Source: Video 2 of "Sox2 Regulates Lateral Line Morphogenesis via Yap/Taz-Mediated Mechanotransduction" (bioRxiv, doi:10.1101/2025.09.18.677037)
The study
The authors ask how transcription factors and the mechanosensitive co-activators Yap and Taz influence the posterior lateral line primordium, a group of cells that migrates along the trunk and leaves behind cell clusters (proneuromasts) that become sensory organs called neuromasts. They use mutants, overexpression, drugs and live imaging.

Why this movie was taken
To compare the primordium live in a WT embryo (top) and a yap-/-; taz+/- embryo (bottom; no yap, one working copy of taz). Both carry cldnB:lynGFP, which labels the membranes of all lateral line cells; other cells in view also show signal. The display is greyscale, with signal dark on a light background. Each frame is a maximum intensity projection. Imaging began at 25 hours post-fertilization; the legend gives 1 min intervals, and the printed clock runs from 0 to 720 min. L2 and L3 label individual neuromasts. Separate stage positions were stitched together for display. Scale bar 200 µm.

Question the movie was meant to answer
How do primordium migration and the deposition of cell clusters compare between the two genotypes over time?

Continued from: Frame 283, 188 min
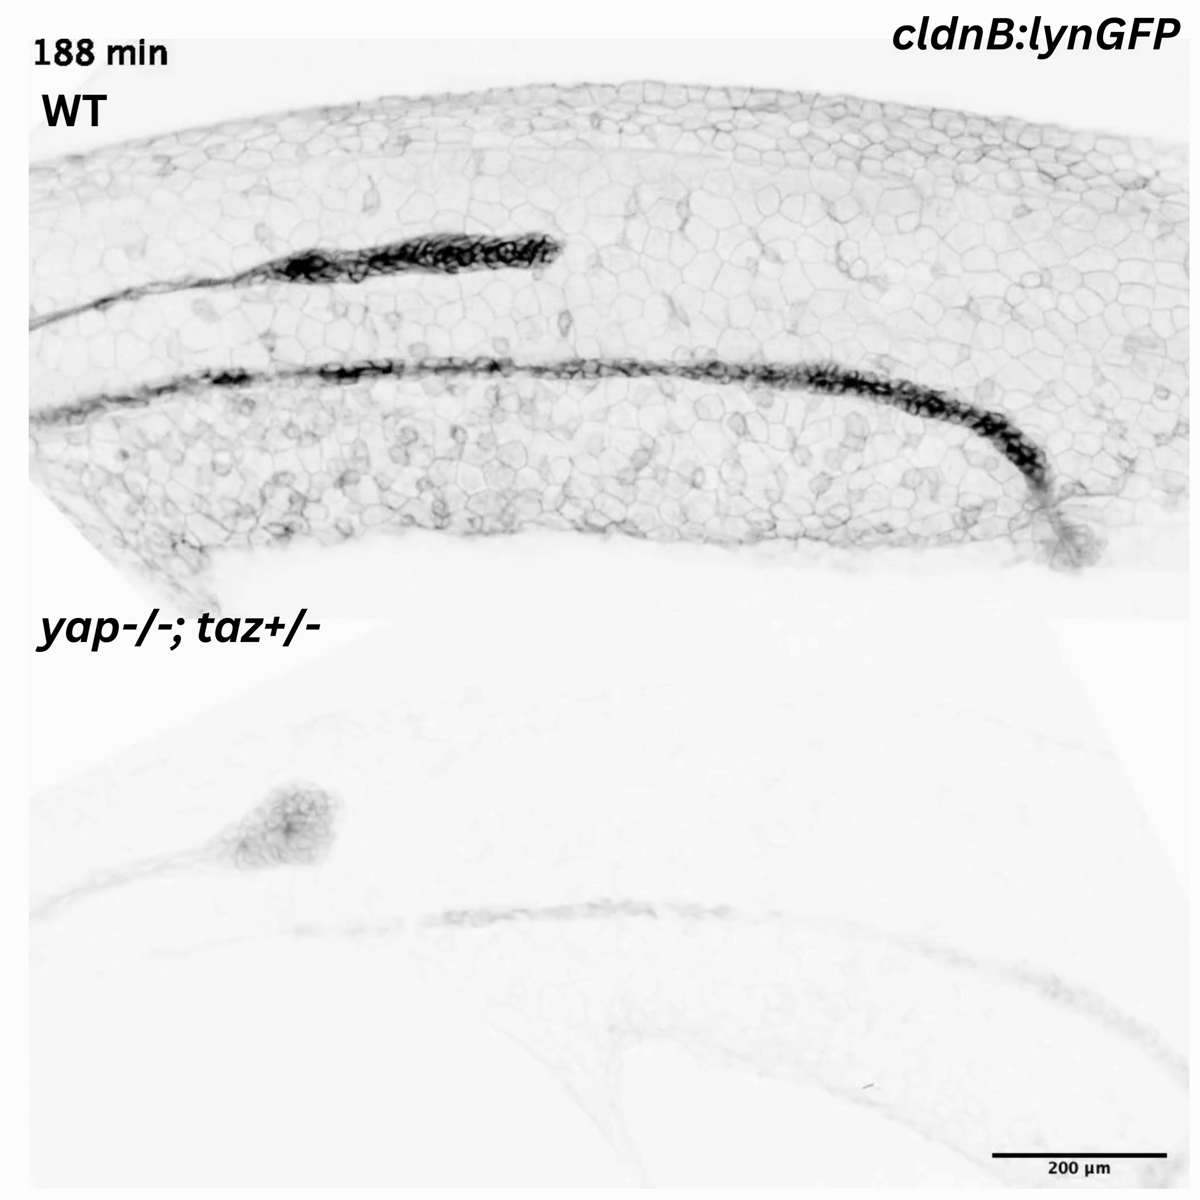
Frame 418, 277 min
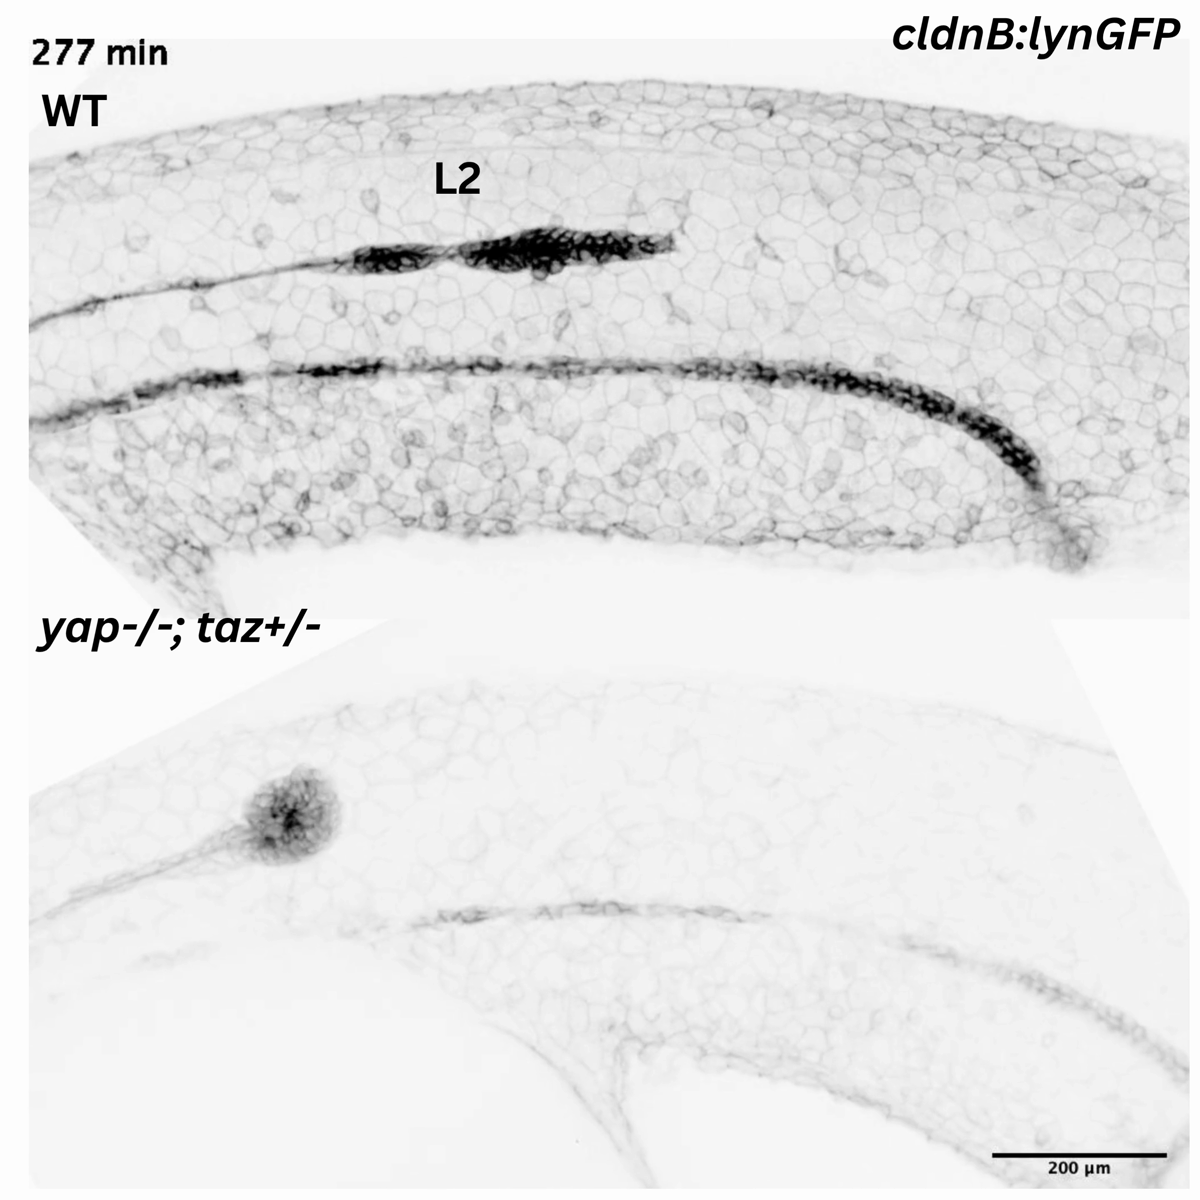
The WT primordium is separating a proneuromast by differential speed. Its leading cells creep until about 220 min, then extend a tapered tip and surge at about 1.8 µm/min, for a net gain of about 130 µm. The trailing cluster, now labelled L2, moves roughly 100 µm, so the looser stretch between them thins to a narrow neck. L2 is therefore slowing, still being carried tailward and not fully deposited. The label means it is not the first proneuromast: L1 presumably lies out of view. The leading body stays near 225 to 245 µm long but thickens in its middle, perhaps because it was compressed while the front paused, with rosette assembly or proliferation also possible; rounded cells at its margin may be dividing.

The mutant front makes essentially no headway, so this stall now spans about 165 minutes. Its rear cells draw in, rounding the mass to about 110 µm across, and the smaller rear focus is pressed to within roughly 35 µm of the dominant one. They do not fully merge, so this is best read as two crowded rosettes with membranes radiating mainly from one centre. In other zebrafish work, slowing the leaders while trailing cells continue brings rosettes together and can fuse them [PMC13405218], so crowding probably follows the stall rather than causing it. No separate cluster forms behind it.

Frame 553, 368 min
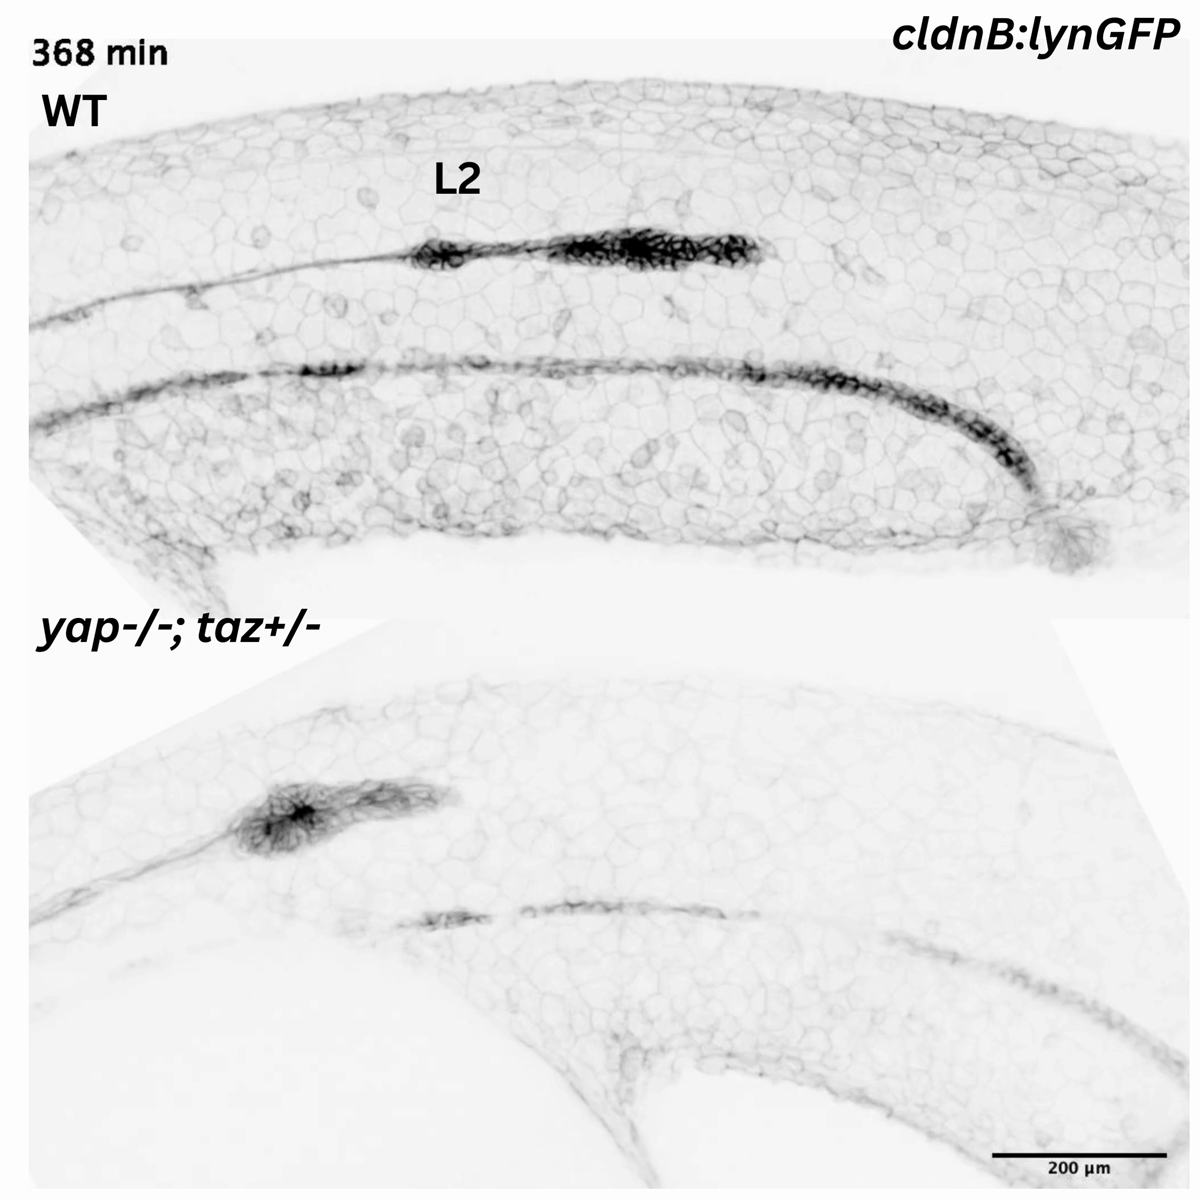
In WT, the primordium is now leaving L2 behind: the cluster's drift slows to roughly 0.5 µm/min while the leading group keeps crawling at about 1.1 µm/min. The neck between them becomes a thin strand about 85 µm long, probably future interneuromast cells. L2 shortens into a tighter knot, consistent with epithelial compaction. The leading body stays near 240 µm, so proliferation probably helps sustain it, though stretching could contribute.

The mutant primordium breaks its stall. After about 30 more minutes as a round mass, its cells push out a narrow tailward tongue that lengthens steadily, carrying the front roughly 120 µm forward, mostly within the last hour. Its speed, about 2 µm/min, is at least comparable to WT, so the stall was temporary and the capacity for guided motility was not lost; leaders may have repolarized or regained the Cxcl12a path. The rear cells stay put, but as the mass is drawn out its two crowded foci begin to move apart again, to about 60 µm, so both rosettes have probably survived the compaction. The rear one may be a proneuromast forming, still broadly joined to the rest.

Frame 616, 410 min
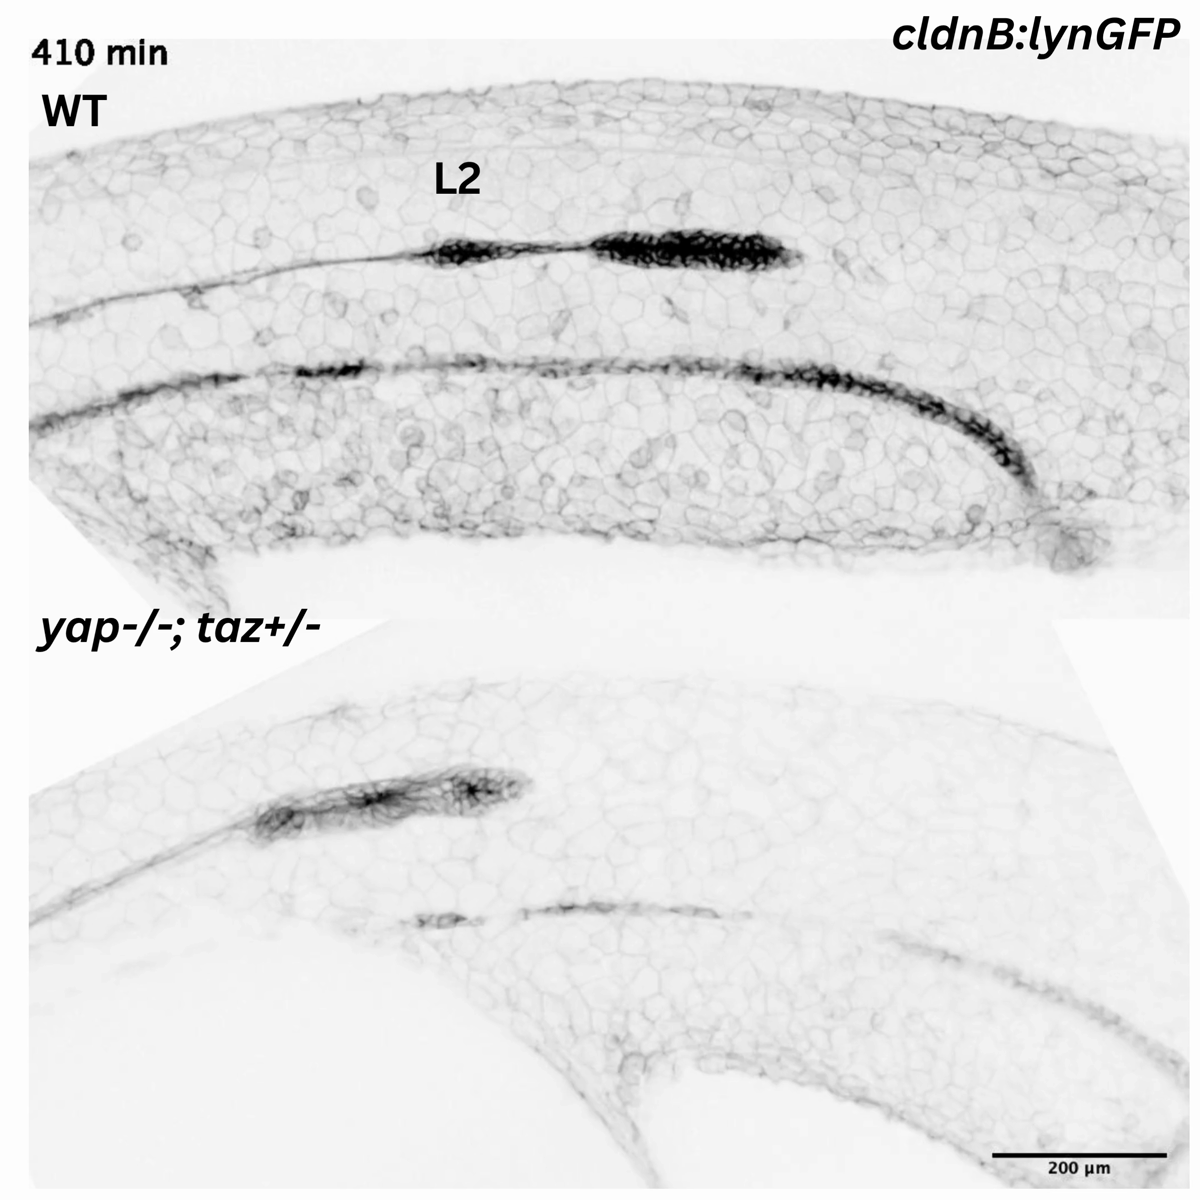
The mutant primordium is now migrating as an elongated collective. Its front gains 85 to 100 µm in 42 min (over 2 µm/min), more than twice the WT front's 35 to 40 µm, so reduced Yap/Taz does not in itself impose slow crawling in this embryo. The rear advances only about 20 µm, so the rounded mass is drawn out to about 300 µm and narrows. Its cells feed forward into the former tongue. The two crowded foci pull apart to more than 100 µm, and a third forms near the front where the tongue cells gather, so three rosette centres probably now lie in a row. In other zebrafish work, rosettes that fused when leaders slowed can split again when migration resumes [PMC13405218]; here they crowded and re-spaced in the same sense. No cluster has separated.

In WT, the leading group outpaces L2, and their strand lengthens to roughly 105 µm. L2 still drifts tailward at about 0.5 µm/min and spreads slightly along the strand, so deposition remains gradual and its earlier tightening has not continued. The leading body stays near 220 to 240 µm.

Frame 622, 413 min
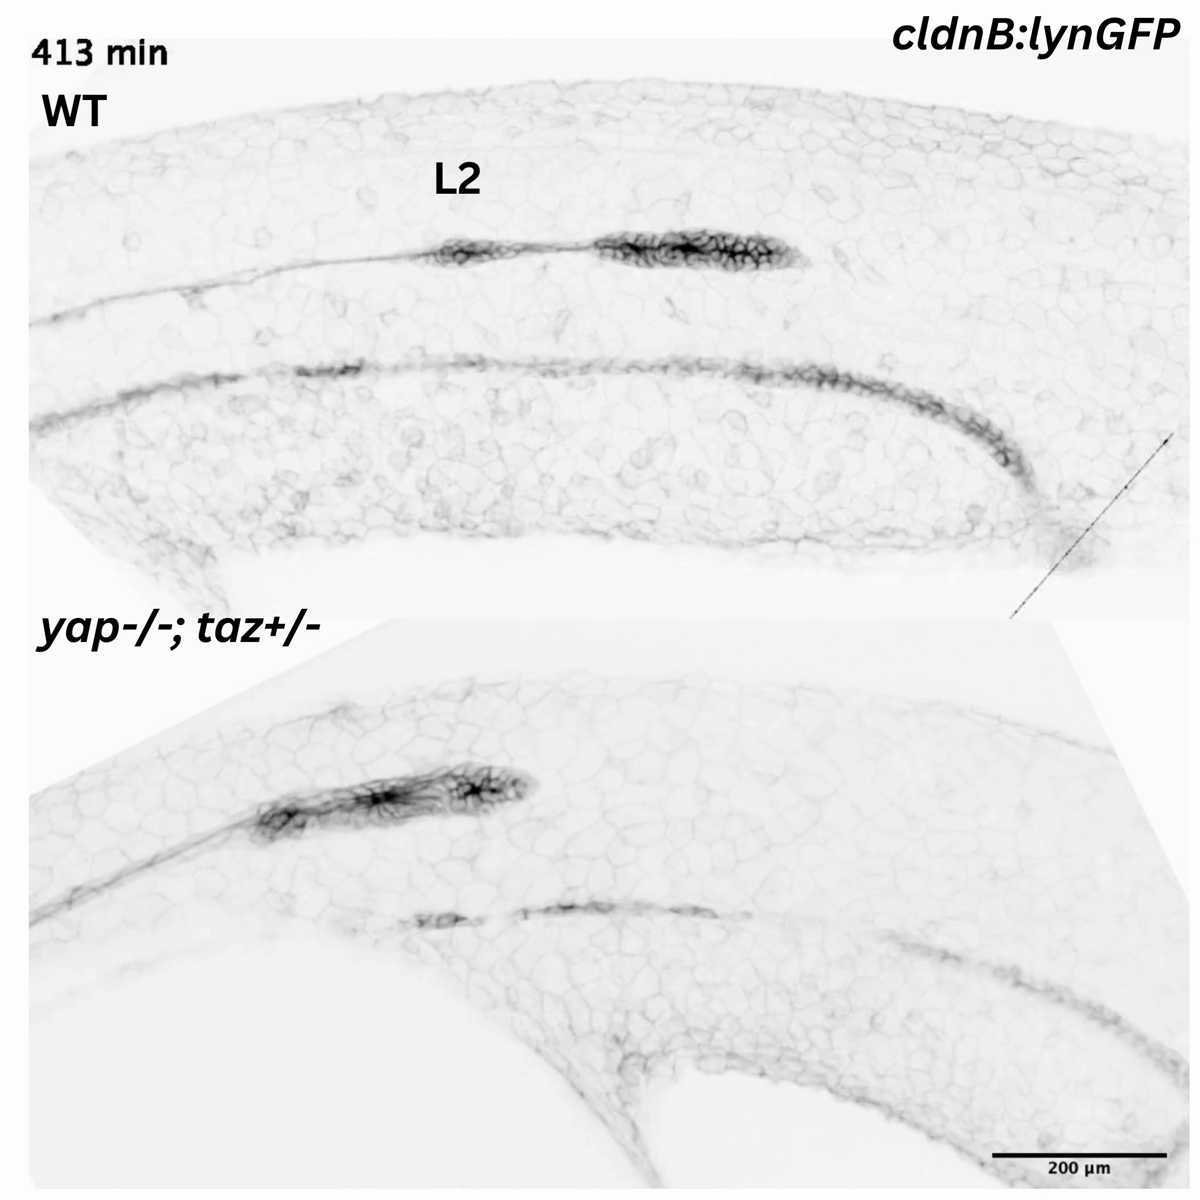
Neither primordium does anything decisive in these three minutes. Each front gains at most a few micrometres, about what ongoing migration predicts, and neither group releases a cluster. L2 and its strand hold their shape, so WT deposition is still gradual and incomplete.

WT membrane signal drops together in primordium, skin and duct, which is a display change, but the lower saturation reveals the leading group's organization. Its cells meet along a dense membrane line that is strongest around the middle, while cells nearer the front show open, polygonal outlines. This is probably where trailing and middle cells are constricting apically into the next rosettes, with less organized progenitors ahead, and it gives the rosette explanation for the thickened middle some support without excluding proliferation.

The mutant keeps three separate foci with membranes converging on them, including one close to its front. Reduced Yap/Taz therefore still permits apparent rosette assembly. WT rosettes look less distinct here, but a projection cannot show whether their spacing truly differs.

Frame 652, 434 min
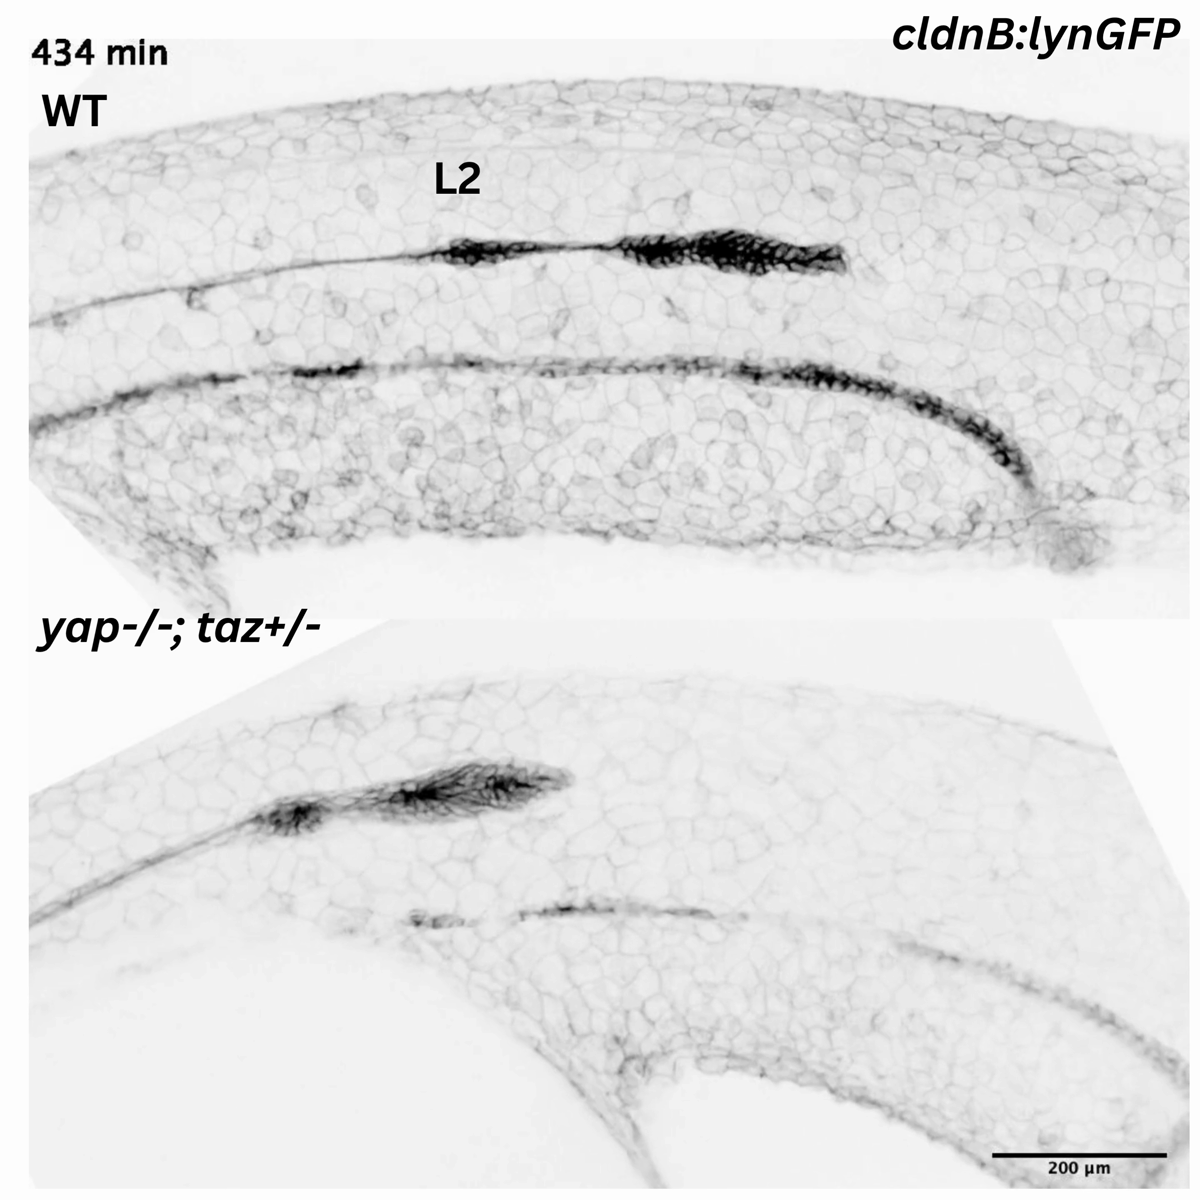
The mutant primordium is now starting to deposit a cluster by the same differential-speed process as WT. Its rear rosette-like group creeps only about 10 µm while the front and middle focus each gain roughly 45 µm, about 2 µm/min. The cells between are drawn into a waist, which becomes clear over the second half of the interval, leaving a compact rear knot about 80 µm long, probably a proneuromast, still attached. The remaining two foci move closer together, so the leading cells stay cohesive as they advance. Reduced Yap/Taz therefore permits the beginning of deposition here, after the long stall and with the cluster still over the yolk ball, well short of the position above the yolk extension where L2 lies in WT.

The WT front gains about 50 µm, roughly matching the mutant, so the earlier twofold speed difference was not sustained. Its rear gains only about 30 µm, so the leading body lengthens slightly and its front narrows, suggesting stretching. L2 drifts about 10 µm and stays tethered by its strand.

